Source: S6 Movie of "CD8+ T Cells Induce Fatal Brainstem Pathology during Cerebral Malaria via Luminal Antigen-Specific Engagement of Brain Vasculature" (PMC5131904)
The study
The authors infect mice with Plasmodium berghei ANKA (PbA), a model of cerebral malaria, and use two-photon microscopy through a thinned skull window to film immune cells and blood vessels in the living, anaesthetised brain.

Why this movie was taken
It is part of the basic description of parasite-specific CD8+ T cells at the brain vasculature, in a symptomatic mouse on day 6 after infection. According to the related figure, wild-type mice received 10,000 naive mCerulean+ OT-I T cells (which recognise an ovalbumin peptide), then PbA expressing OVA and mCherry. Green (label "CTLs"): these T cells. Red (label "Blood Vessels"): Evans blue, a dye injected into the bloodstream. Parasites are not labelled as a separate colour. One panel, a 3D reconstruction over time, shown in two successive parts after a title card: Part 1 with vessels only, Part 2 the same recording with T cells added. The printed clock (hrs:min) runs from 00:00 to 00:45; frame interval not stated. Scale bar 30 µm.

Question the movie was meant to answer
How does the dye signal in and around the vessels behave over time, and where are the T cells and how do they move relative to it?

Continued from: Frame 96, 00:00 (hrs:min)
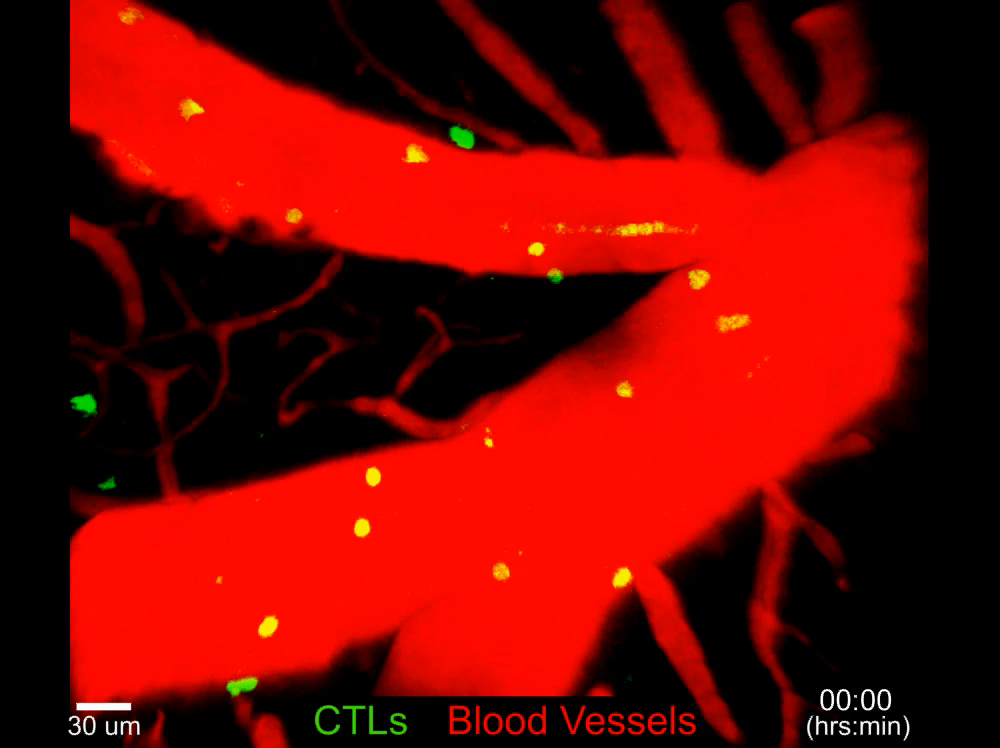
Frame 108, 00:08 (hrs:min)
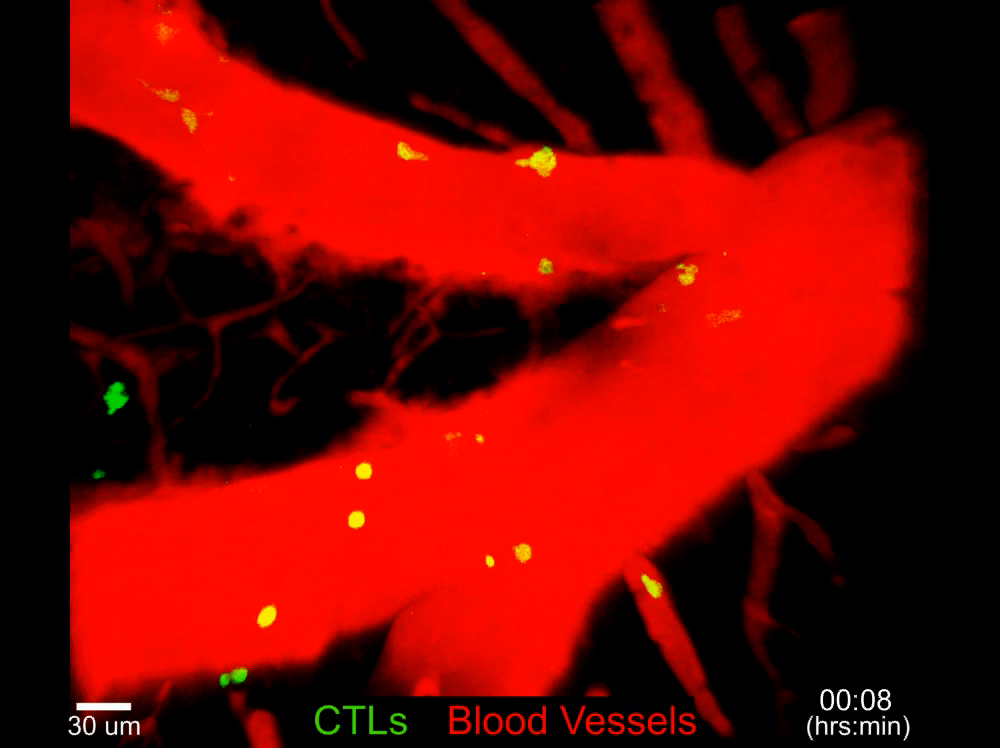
The OT-I cells are now sorting into different behaviours. Three round cells on the lower trunk move only with the slight drift of the whole field, as firmly adherent cells would, while streaks crossing the trunk and junction at 00:01 are gone by 00:03, consistent with cells being carried in blood. Others crawl. A cell starting just outside the upper vessel's upper wall changes shape and travels about 45 µm along it toward the junction, roughly 5-6 µm/min, ending over the vessel. Another moves about 15-20 µm through the dark gap between capillaries. Both are probably perivascular or meningeal, because neither begins in dye-filled lumen.

As in the first showing, Evans blue fringes the upper vessel's lower wall by 00:01 and the lower trunk from about 00:07. T cells do not cluster along either fringe, although isolated cells lie near both. If the leakage is real, it probably does not require a T cell at every site; brief contacts, soluble signals or hidden cells could contribute. A depth shift still competes.

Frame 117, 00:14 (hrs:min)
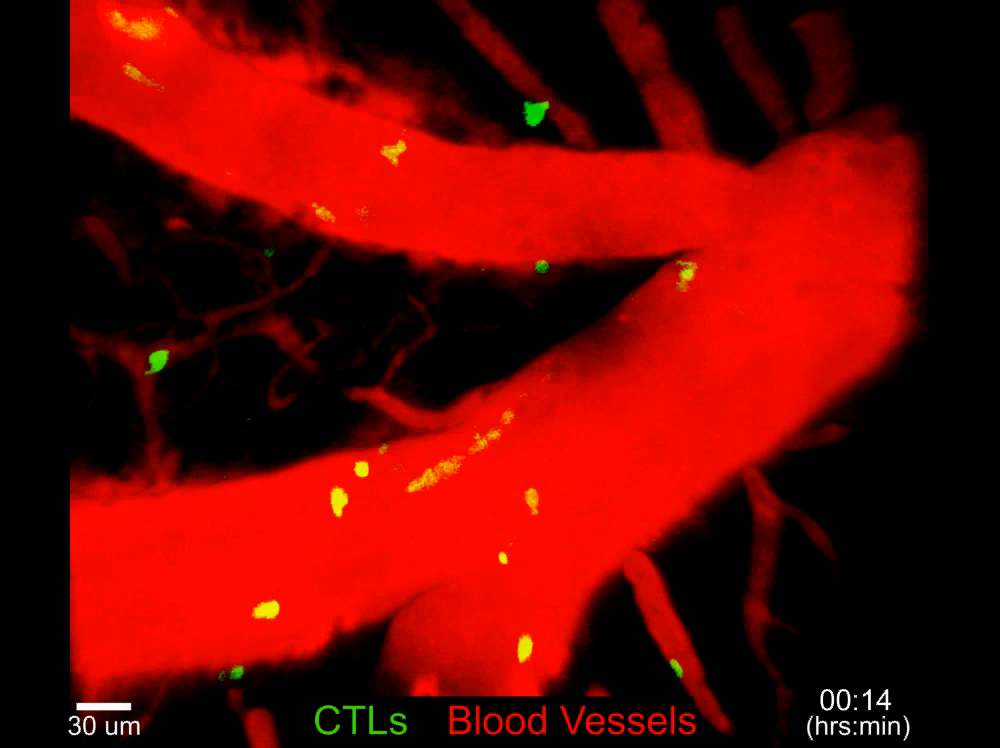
A dye cloud opens along the upper vessel's upper wall in the wake of a moving OT-I cell. From 00:09 to 00:13 this cell follows the wall toward the junction at roughly 15-20 µm/min; Evans blue appears outside the stretch just behind it at 00:11, and the dye front then moves the same way with the cell or within a minute or two of it. Contact could be triggering junction opening, but one passage cannot show it, and a tilting image plane could also sweep along the wall.

The other OT-I cells keep patrolling on and outside the vessels. The crawler over the upper vessel leaves its outline by about 00:11 and ends roughly 25 µm away beside a thin branch. This is probably not extravasation caught live, since it began outside the wall. The cell between capillaries travels about 30 µm to a capillary branch point. Another moves about 45 µm along a thin vessel away from the lower trunk, far too slowly to be carried by blood, so it is probably crawling on the wall, inside or out. One supposedly firmly adherent trunk cell elongates and shifts after 00:11, so that arrest was not permanent.

Beneath the lower wall, a stationary cell remains visible while surrounding dye clears, which weakens, without excluding, a depth shift there.

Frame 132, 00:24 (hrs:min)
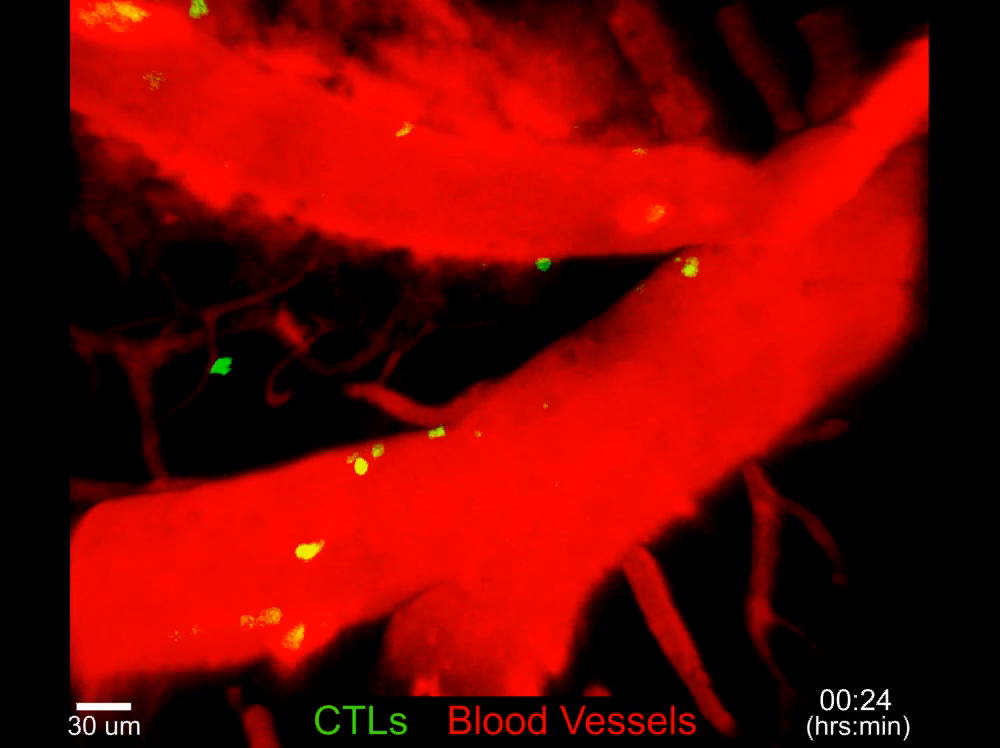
The vessel-associated OT-I cells now show a shared direction, while the barrier opens without them gathering at the leak. Two cells follow the upper vessel's lower side toward the junction at roughly 15-20 µm/min from 00:14 to 00:17, and one on the lower trunk keeps similar pace from the tributary. That is far slower than blood, so they are probably rolling or crawling on endothelium. The common heading hints that blood drains toward the junction, though T cells can also crawl against flow. Another trunk cell creeps about 40 µm, while those near the junction and beneath the upper vessel hardly move.

Evans blue spreads over the upper wall's surroundings fastest from 00:14 to 00:18, beyond the stretch the earlier wall-following cell was seen to travel, so no cell need pass each new site. One cell near that wall changes shape but stays put; the former crawler heads away through the growing cloud at about 14 µm/min and exits the view. Prolonged contact could loosen junctions locally, but diffuse signals could too. The stationary cells argue against a large sideways shift of the whole field, although the brightening of all lumens at 00:17 and the incoming band still allow a depth shift.

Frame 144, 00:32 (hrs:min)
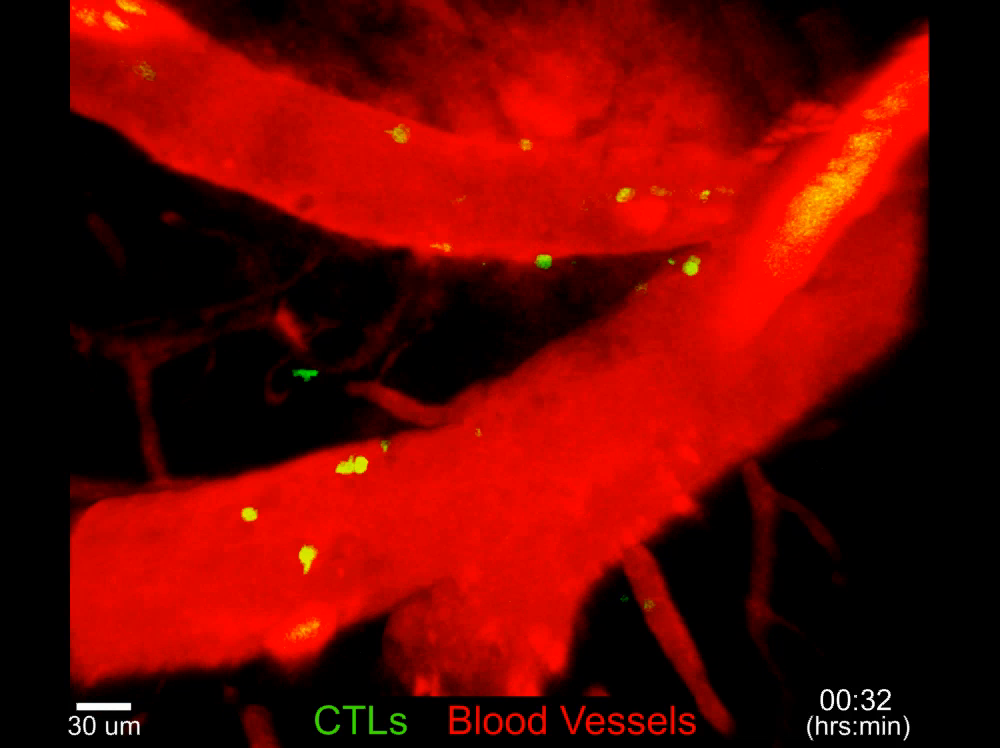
The OT-I cells keep working as separate populations while the dye cloud beneath the upper vessel retreats. Outside the vessels, one cell crosses the capillary gap by about 45 µm in eight minutes (roughly 6 µm/min), elongating and briefly branching as it reaches a looped capillary, as expected of a T cell crawling through tissue or perivascular space. On the lower trunk, a pair and a shape-changing neighbour stay put, while strings of spots at 00:28, and near the junction at 00:32, are probably cells carried or rolling during the scan. Another stays about three minutes on or in a thin branch.

Evans blue beneath the lower wall peaks at 00:24-00:25 and recedes from about 00:26, starting away from the junction, with no T cells gathered there; a new cell reaches this margin only around 00:31. Nearby capillary segments appear and vanish, so a local depth shift remains likely despite the stationary cells. The grainy T-cell-channel patch filling the overlying band is probably spillover from saturated dye, not accumulating T cells.

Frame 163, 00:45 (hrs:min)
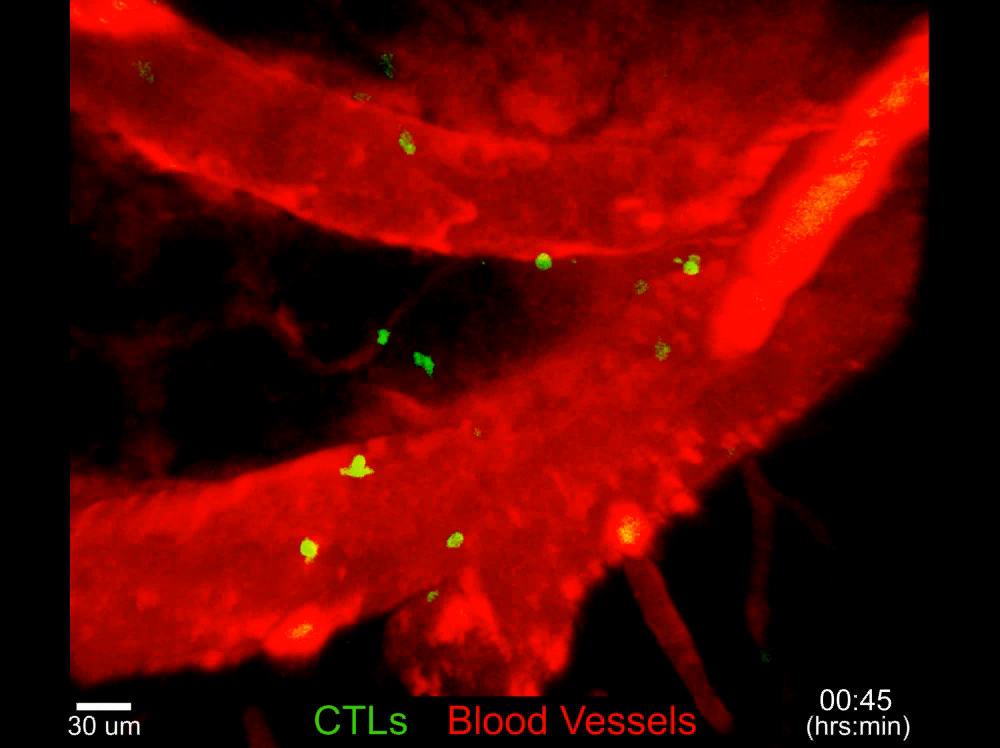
The OT-I cells keep the same mix of arrest and patrol, but crawling along the upper vessel's lower wall has reversed. One cell follows that wall away from the junction for about 110 µm from 00:31 to 00:39 (roughly 14 µm/min), and another takes the same heading from 00:40, opposite to the pair seen at 00:14-00:17. Flow alone therefore does not set their direction; these are probably active crawlers. The first leaves no dye fringe behind it up to 00:38, so passage of a T cell is not enough to open the wall visibly.

The cells arrested at that margin and near the junction stay put. The trunk pair holds position, while its neighbour stretches about 25 µm away from the junction by 00:37 and draws back by 00:39, as if probing. The crawler in the capillary gap advances about 40 µm by 00:41, then slows. A second cell appears at the lower trunk's edge at 00:39 and moves into the gap by 00:42 at about 7 µm/min. It may be leaving the vessel, or may have been outside the wall already; it starts too far from the first for a division.

The lumens go on dimming steadily, exposing rims and trunk spots. Most spots lack mCerulean, so they are probably dye-laden macrophages, other leukocytes or damaged wall cells. The V-shaped edge and wedge haze also develop without T cells gathering; earlier or diffuse T-cell effects remain possible.

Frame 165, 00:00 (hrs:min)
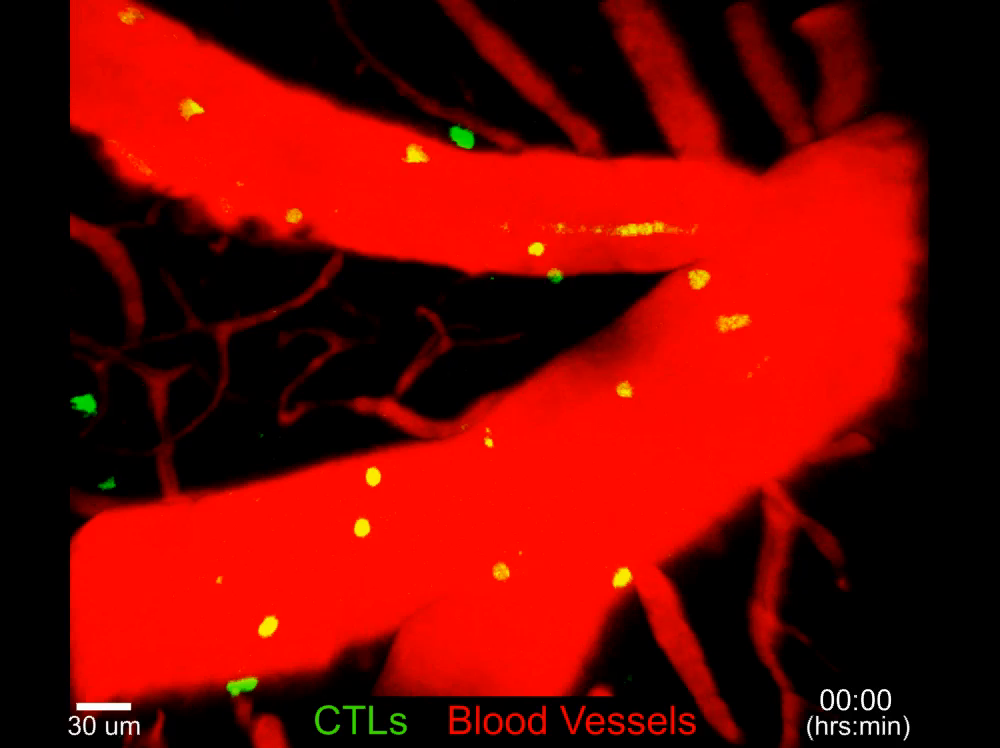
The recording has looped back to 00:00, so the refilled lumens and dark tissue are not recovery, but they do let the start be compared directly with the end. Over 45 minutes the large vessels largely keep their calibre, so the net change is in where Evans blue sits: it fades from the lumens, outlines the walls and hazes the tissue above the upper vessel and in the wedge. Tissue beyond the lower trunk stays dark, with its nearest branch still sharp and the farther ones dimmer. If depth shifts do not explain this, barrier failure is patchy rather than general. Most capillaries between the vessels are lost from view by the end, probably through depth shift, although poor perfusion is possible.

OT-I cells do not visibly accumulate: about 19 are seen at the start and about 14 at the end. The cells at the junction and lower margin end within about 10 µm of their start, matching field drift, so they were probably arrested throughout.

The tissue beside the ragged stretch is hazy again in the last image, after clearing in between, so the comparison does not settle whether it marked early leakage.

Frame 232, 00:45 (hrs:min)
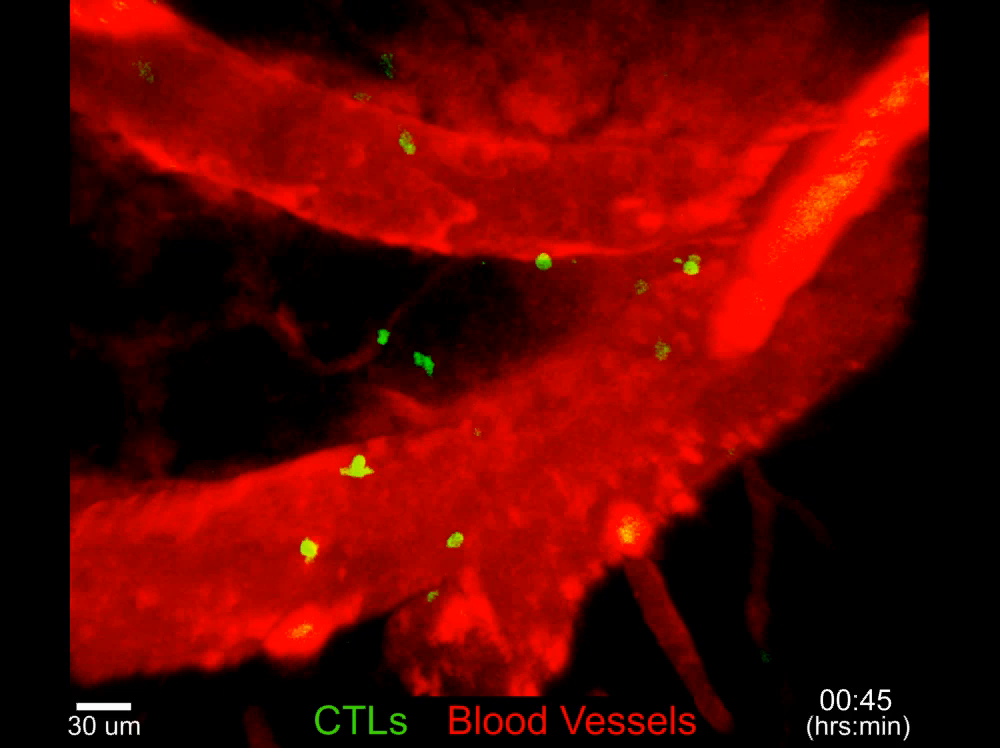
The large vessels go on losing Evans blue from their lumens while the dye in their walls holds or grows. The lumens are already much dimmer by 00:37 and dim further by 00:45. The upper vessel's lower rim changes little in brightness over those minutes, so its growing prominence is mostly unmasking of dye already there, whereas the V-shaped edge really brightens. Haze in the wedge is transient: it peaks at about 00:41 and falls back in its centre to about its 00:37 level, lingering near the junction. This fits albumin-bound dye retained in walls or sheaths while plasma dye falls. The overlying band hardly lengthens over those last eight minutes, so continued broad depth drift explains the change poorly. Capillaries blur, however, so a local shift remains possible.

OT-I cells at the upper vessel's margin and junction stay fixed. One trunk cell, drawn out with a thin process at 00:37, pulls back about 25 µm toward the junction and by 00:45 is where it was at 00:33, so it probes or crawls locally without travelling. Faint T-cell-channel signal inside the brightest wall spots is probably dye spillover, although a hidden OT-I cell is possible.

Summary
On day 6, the blood-brain barrier around large surface vessels, probably pial veins, appears to leak in patches while parasite-specific CD8+ T cells occupy and patrol the same region. At 00:00, Evans blue bound to plasma albumin fills the lumens and the surrounding tissue is mostly dark. Dye fringes the upper vessel's lower wall by 00:01 and the lower trunk by about 00:07-00:09. It retreats there by 00:16, while a cloud grows beyond the upper wall from about 00:11, just behind a T cell moving along that wall, and reaches at least 80 µm by 00:26. Dye returns briefly beneath the lower wall at about 00:24 and 00:39. The lumens dim steadily, so that by 00:45 dye outlines walls and marks wall spots; haze in the wedge between vessels peaks at about 00:41. Loosened junctions or endothelial damage, followed by trapping in walls and perivascular sheaths, could explain this, though local depth shifts probably contribute. Most of the visible OT-I cells, about 19 at the start and 14 at the end, overlap large vessels. Some stay arrested for 45 minutes, others crawl at 4-20 µm/min, and brief streaks suggest cells carried in blood.

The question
The movie answers this partly. Dye shifts from mostly luminal (00:00) to patchy outside the vessels (00:09, 00:24), then to stained walls and haze with dim lumens (00:45). Net redistribution is clear; each retreat or spread is less certain, because several occur within a minute, capillaries blur and an overlying vessel probably enters view. OT-I cells lie mainly over or beside large vessels, with a few among capillaries. They arrest, creep or crawl, without visibly gathering at sites of dye escape (Part 2, 00:24 and 00:45). One passage along the upper wall (00:09-00:13) is followed within a minute or two by dye outside that stretch, but a later passage along the lower wall (00:31-00:38) is not. The projection cannot separate luminal from perivascular cells. Without an uninfected or T-cell-depleted comparison, the movie shows association, not that T cells cause leakage.

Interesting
1. Dye-rich wall spots, about 10 µm wide, become visible from the early 00:30s and more numerous by 00:45, mostly without mCerulean. Lumen dimming unmasks some of them. They could be perivascular macrophages taking up albumin, or damaged wall cells. The spots are clear; their identity is uncertain. Macrophage reporter mice and a death dye would distinguish these.

2. Tissue beyond the lower trunk stays dark while other borders haze. Barrier failure may depend on local endothelial state, such as antigen presentation. I am moderately sure of the pattern, less of its cause, since depth may differ. Single-plane imaging with a second tracer, then staining for junction proteins and MHC class I, would test it.

3. Cells at the lower margin and junction stay arrested while two cells follow the upper vessel toward the junction (00:14-00:17) and two later ones follow the same wall the opposite way (00:31-00:43), at roughly 10-20 µm/min. Arrest could mark antigen recognition, and the two-way traffic suggests active crawling rather than drift with flow. The motion is clear; the reasons are guesses. Blocking MHC class I, comparing T cells of another specificity and measuring flow would test them.

